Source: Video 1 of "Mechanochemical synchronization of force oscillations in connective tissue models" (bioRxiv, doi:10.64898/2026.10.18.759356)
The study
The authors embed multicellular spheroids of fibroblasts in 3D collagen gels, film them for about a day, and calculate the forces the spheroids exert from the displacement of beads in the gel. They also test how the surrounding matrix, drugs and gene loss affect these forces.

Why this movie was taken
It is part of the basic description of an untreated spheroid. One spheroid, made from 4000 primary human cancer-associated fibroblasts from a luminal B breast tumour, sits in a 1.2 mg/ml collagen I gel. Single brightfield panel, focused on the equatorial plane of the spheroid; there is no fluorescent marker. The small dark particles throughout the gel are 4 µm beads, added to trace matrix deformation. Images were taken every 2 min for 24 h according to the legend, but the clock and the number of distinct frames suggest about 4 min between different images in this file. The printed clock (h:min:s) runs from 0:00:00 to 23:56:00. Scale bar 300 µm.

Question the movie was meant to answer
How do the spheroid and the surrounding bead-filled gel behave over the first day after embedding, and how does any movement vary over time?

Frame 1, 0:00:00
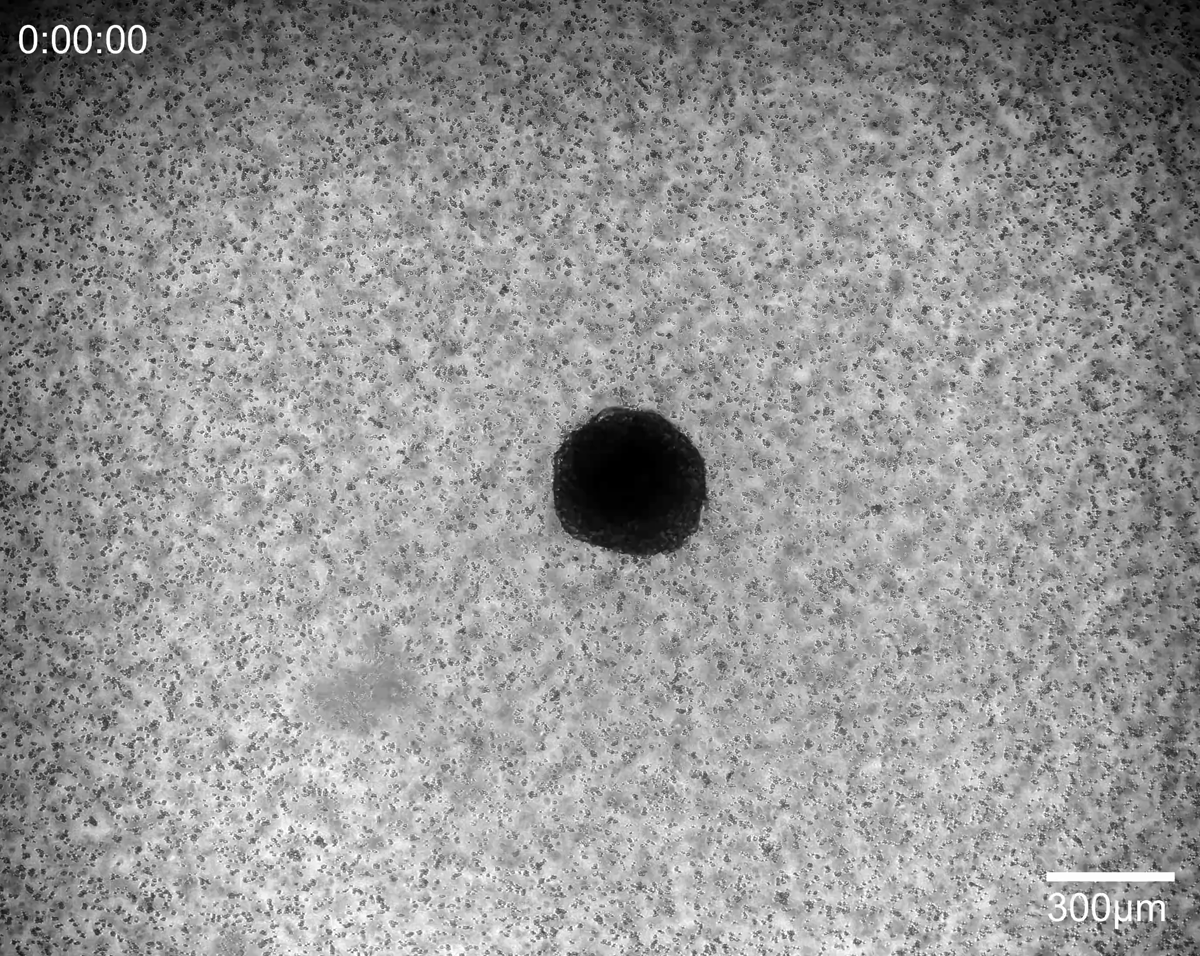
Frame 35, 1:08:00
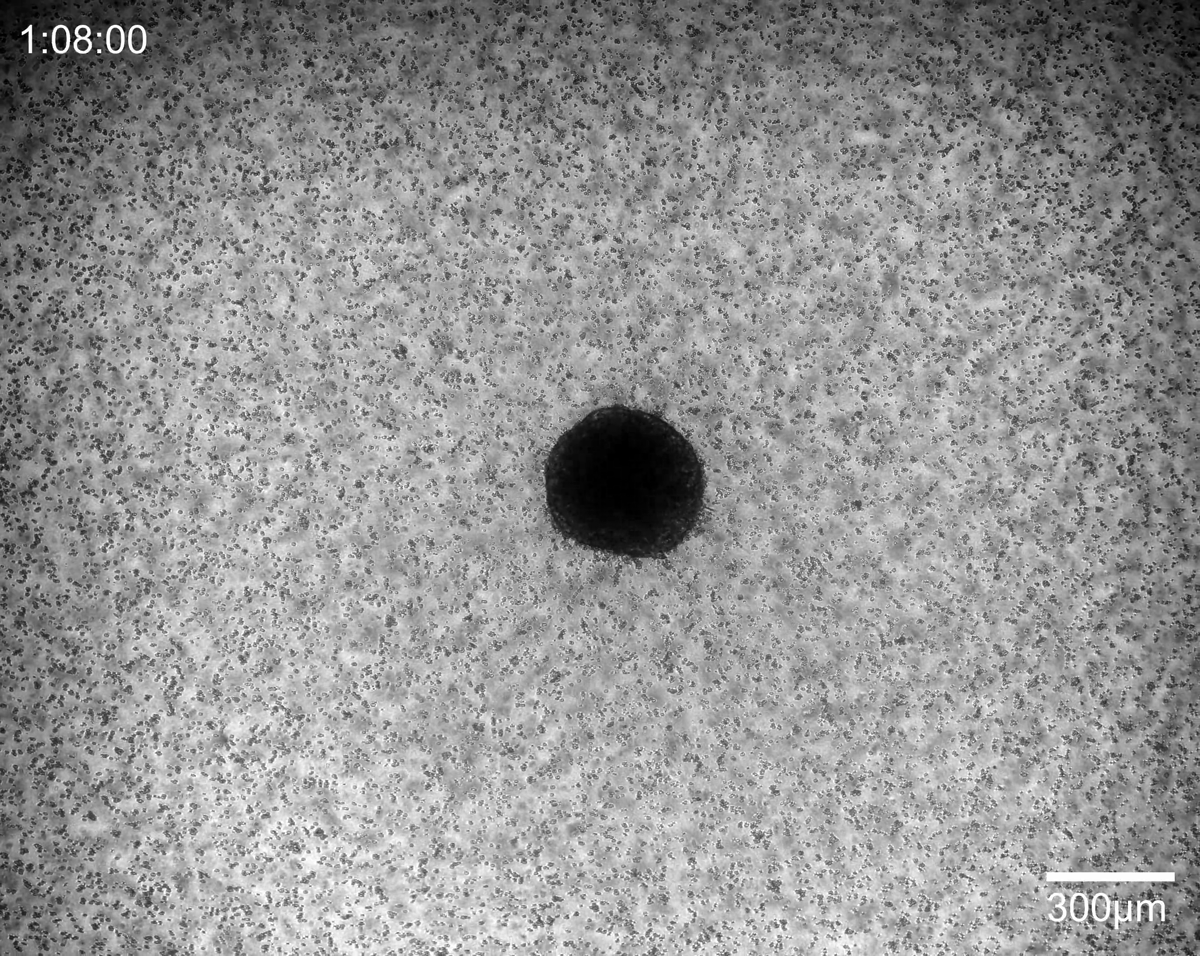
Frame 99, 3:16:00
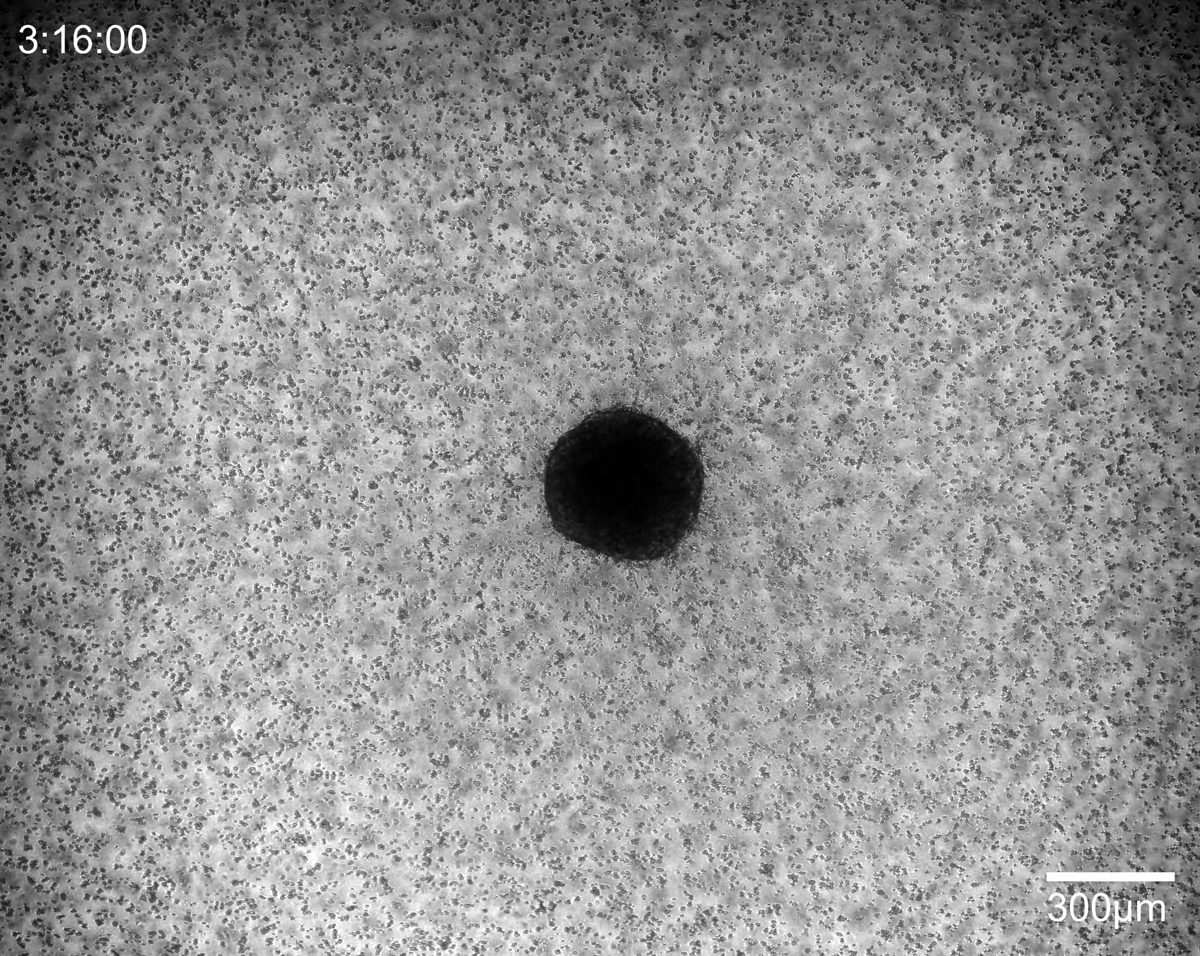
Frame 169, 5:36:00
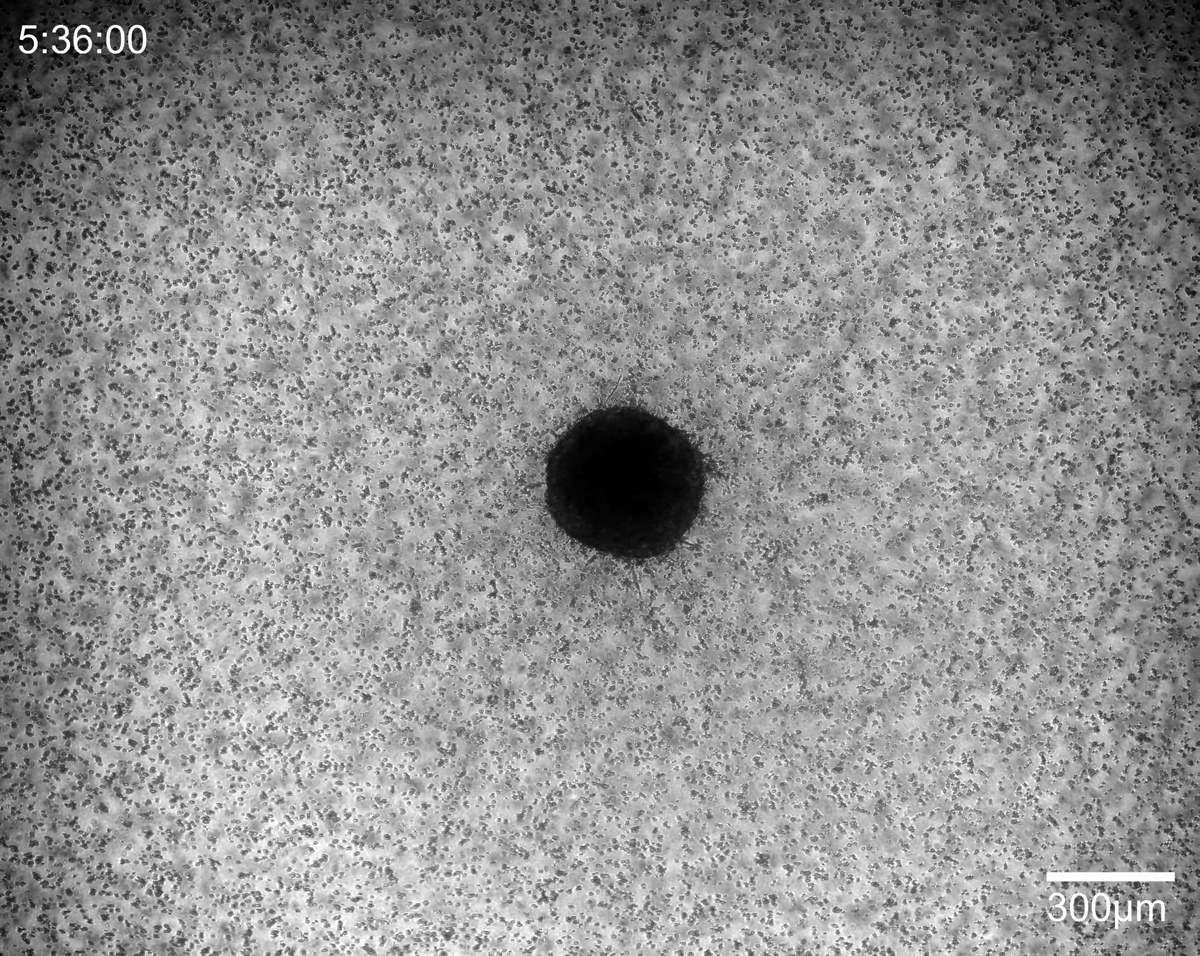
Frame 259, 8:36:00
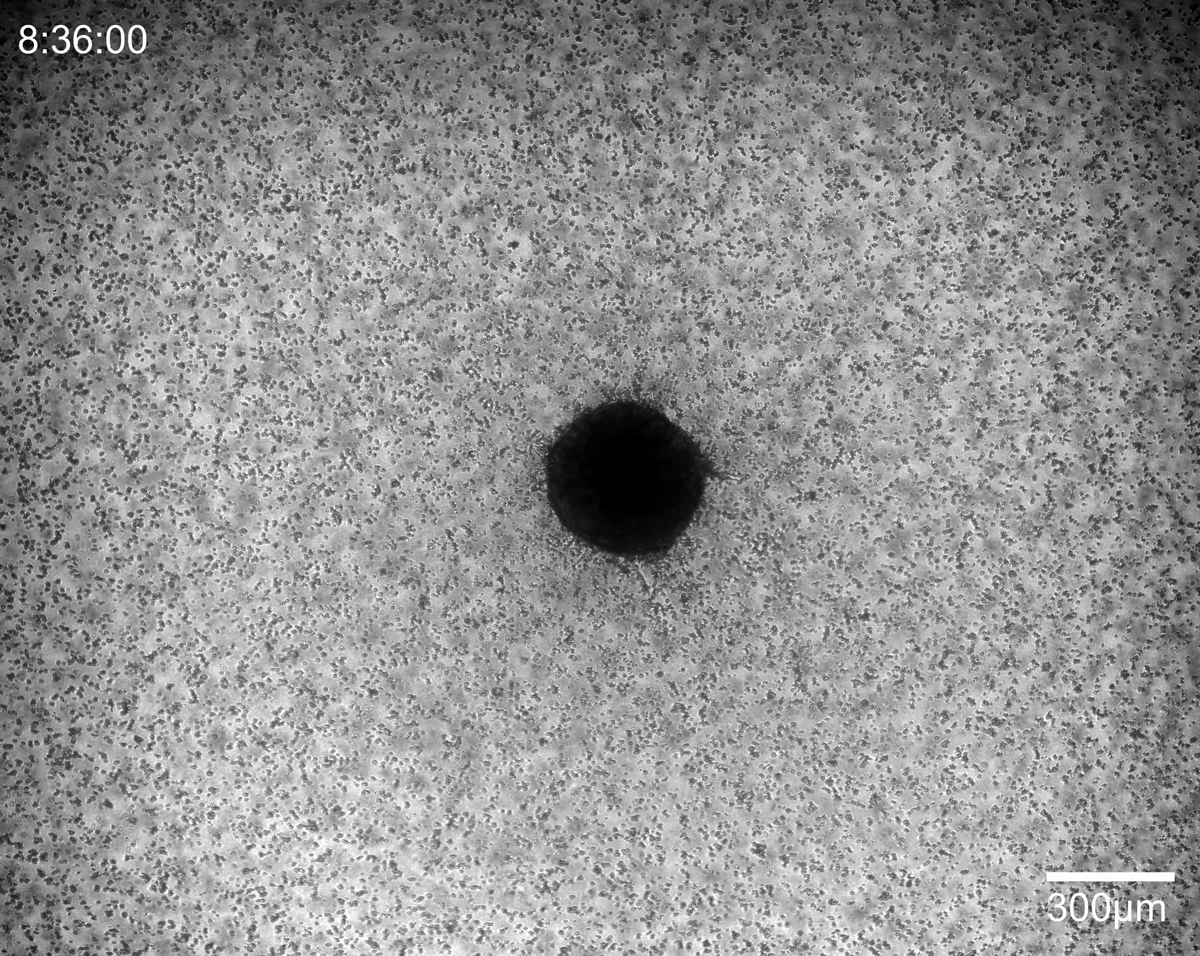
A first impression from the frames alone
Sudden recoil barely decays with distance, although the slow inflow does. In the first hour the inflow falls from about 40 µm at 170-320 µm from the rim to 20-25 µm at 500-750 µm. Each later release moves near and far beads by almost the same amount. Strain-stiffening collagen is known to flatten the decay of deformation (PMC7192581), but two different profiles in one gel suggest two different responses. Inference: fast recoil is elastic and carried by pre-stretched fibres. Slow inflow includes local plastic rearrangement and compaction of fibres. The flatter recoil could also simply reflect a gel that is more prestressed later in the day.

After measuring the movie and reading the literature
Quick gel recoil fades slightly less with distance
Most of the reported contrast between steep inflow and flat recoil is just the gel's response changing over the day, but in three spheroids the quick releases still faded slightly less with distance than the slow pull measured around the same time.

The tests that would show the cause are missing: tension was not removed, fibres were not imaged, and the GelMA and Matrigel panels had no usable pulses. What follows separates what is seen from what is inferred.

The first reader saw that early inflow is strong near the spheroid and weak far away, whereas later releases move near and far beads almost equally. Both halves are in the pixels. By 1:08 the inflow is 38.8 µm at 170-250 µm from the rim and 18.6 µm at 750-850 µm. Late releases have an exponent of about -0.11.

The halves come from different times of day, and that is most of the story. In the first hour release and pull decay alike (-0.70 and -0.71, from only two outward steps), and both flatten afterwards. An almost pulse-free spheroid of healthy fibroblasts shows the same flattening, from -0.73 to about -0.3. Progressive flattening through strain stiffening is published by the same group (PMC7192581), and Fig. 1a of the source plots it for cumulative deformation.

A smaller difference survives time matching in three spheroids, one of each cell type. In hepatic stellate cells 11 of 11 releases were flatter than the slow inflow just before them (medians -0.20 and -0.35), in 6 of 6 sectors. In healthy fibroblasts the one release measured gave -0.11, with -0.30 before and after. In the main movie 49 of 52 releases were flatter than the neighbouring pulls, but by only 0.02-0.06 against matched pulls.

Several measurements go against it. In the main movie 3 of 6 sectors show the reverse, and allowing for inflow during the release shrinks the gap. In the stellate-cell movie, summed small steps at 15-20 h gave -0.09, contrary to the long-lag values; tracking error at very small steps is likely but not proven.

The quick re-pull is almost as flat as the release (-0.22 and -0.15), so speed rather than direction may matter. One inference is that quick motions travel along taut fibres while slow inflow also rearranges collagen. Collagen recovers from brief stretch but keeps a set after long stretch (PMC5635002), and the source gels show hysteresis. Pulling by invading strands is an open rival.

Only the time-matched comparison is left as new. I did not find it in the source passages, the two figures opened, or the papers read. Removing tension at the end, with near and far recovery measured separately, would decide.

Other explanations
- Prestress/clock time alone: explains most of the contrast; does not explain the residual within the same hour in HSC (11 of 11) and healthy fibroblasts (1 of 1). About 15% as the full account.
- Where cells pull: strands growing into the gel may add short-range pulling to slow inflow, while pulses come from the whole spheroid. Strands are visible late, yet HSC difference is present at 3.3 h (-0.40 vs -0.52). About 20%; untested.
- Slow bulk or out-of-plane motion added to inflow: translation cancels in sector averages; vertical motion is not measured, and the authors note sinking in SI Video 7. About 10%.
- PIV bias: against, lags from 2 to 10 µm agree (-0.29 to -0.32) and synthetics are recovered; for, the HSC step-sum discrepancy. About 5%.
- Magnification/focus: about 0.08% reversing with each pulse would suffice (inference); not strictly excluded. About 5%.

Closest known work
Nearest: PMC7192581 (opened). Same: spheroid method; exponent from -2 at low to about -0.2 at high pressure; profiles flatten with time; luminal B spheroids twitch and relax; plasticity acknowledged, elastic model fits. Left as new: only the time-matched comparison of fast and slow distance decay, not seen in the passages read.
PMC5635002 (opened): collagen almost fully recovers after brief stretch but keeps densified fibres after long dwell. Same idea of fast elastic and slow irreversible response; differs in cell pairs and microstretching, no radial far-field profile.
PMC6478854 (opened): far-reaching collagen deformation by fibroblasts; no two-timescale decay in passages read.
PMC6472805 and PMC8115695 (abstract openings only): irreversible collagen remodelling near cells, plastic response to back-and-forth tension.

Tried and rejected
- First-hour inflow against late recoil: confounded by clock time.
- HSC frame-step sums at 15-20 h (-0.09): set aside for long-lag displacement (-0.27 to -0.31); they speak against the reading and their error is not proven.
- Three-cycle net in the first 2 h: invalid, beyond search range.
- GelMA/Matrigel as negative control: beads move slightly outward, no usable pulses.
- Translation and a step growing with distance: rejected.
- Six literature searches gave no paper comparing fast and slow decay; they match titles and abstracts only.

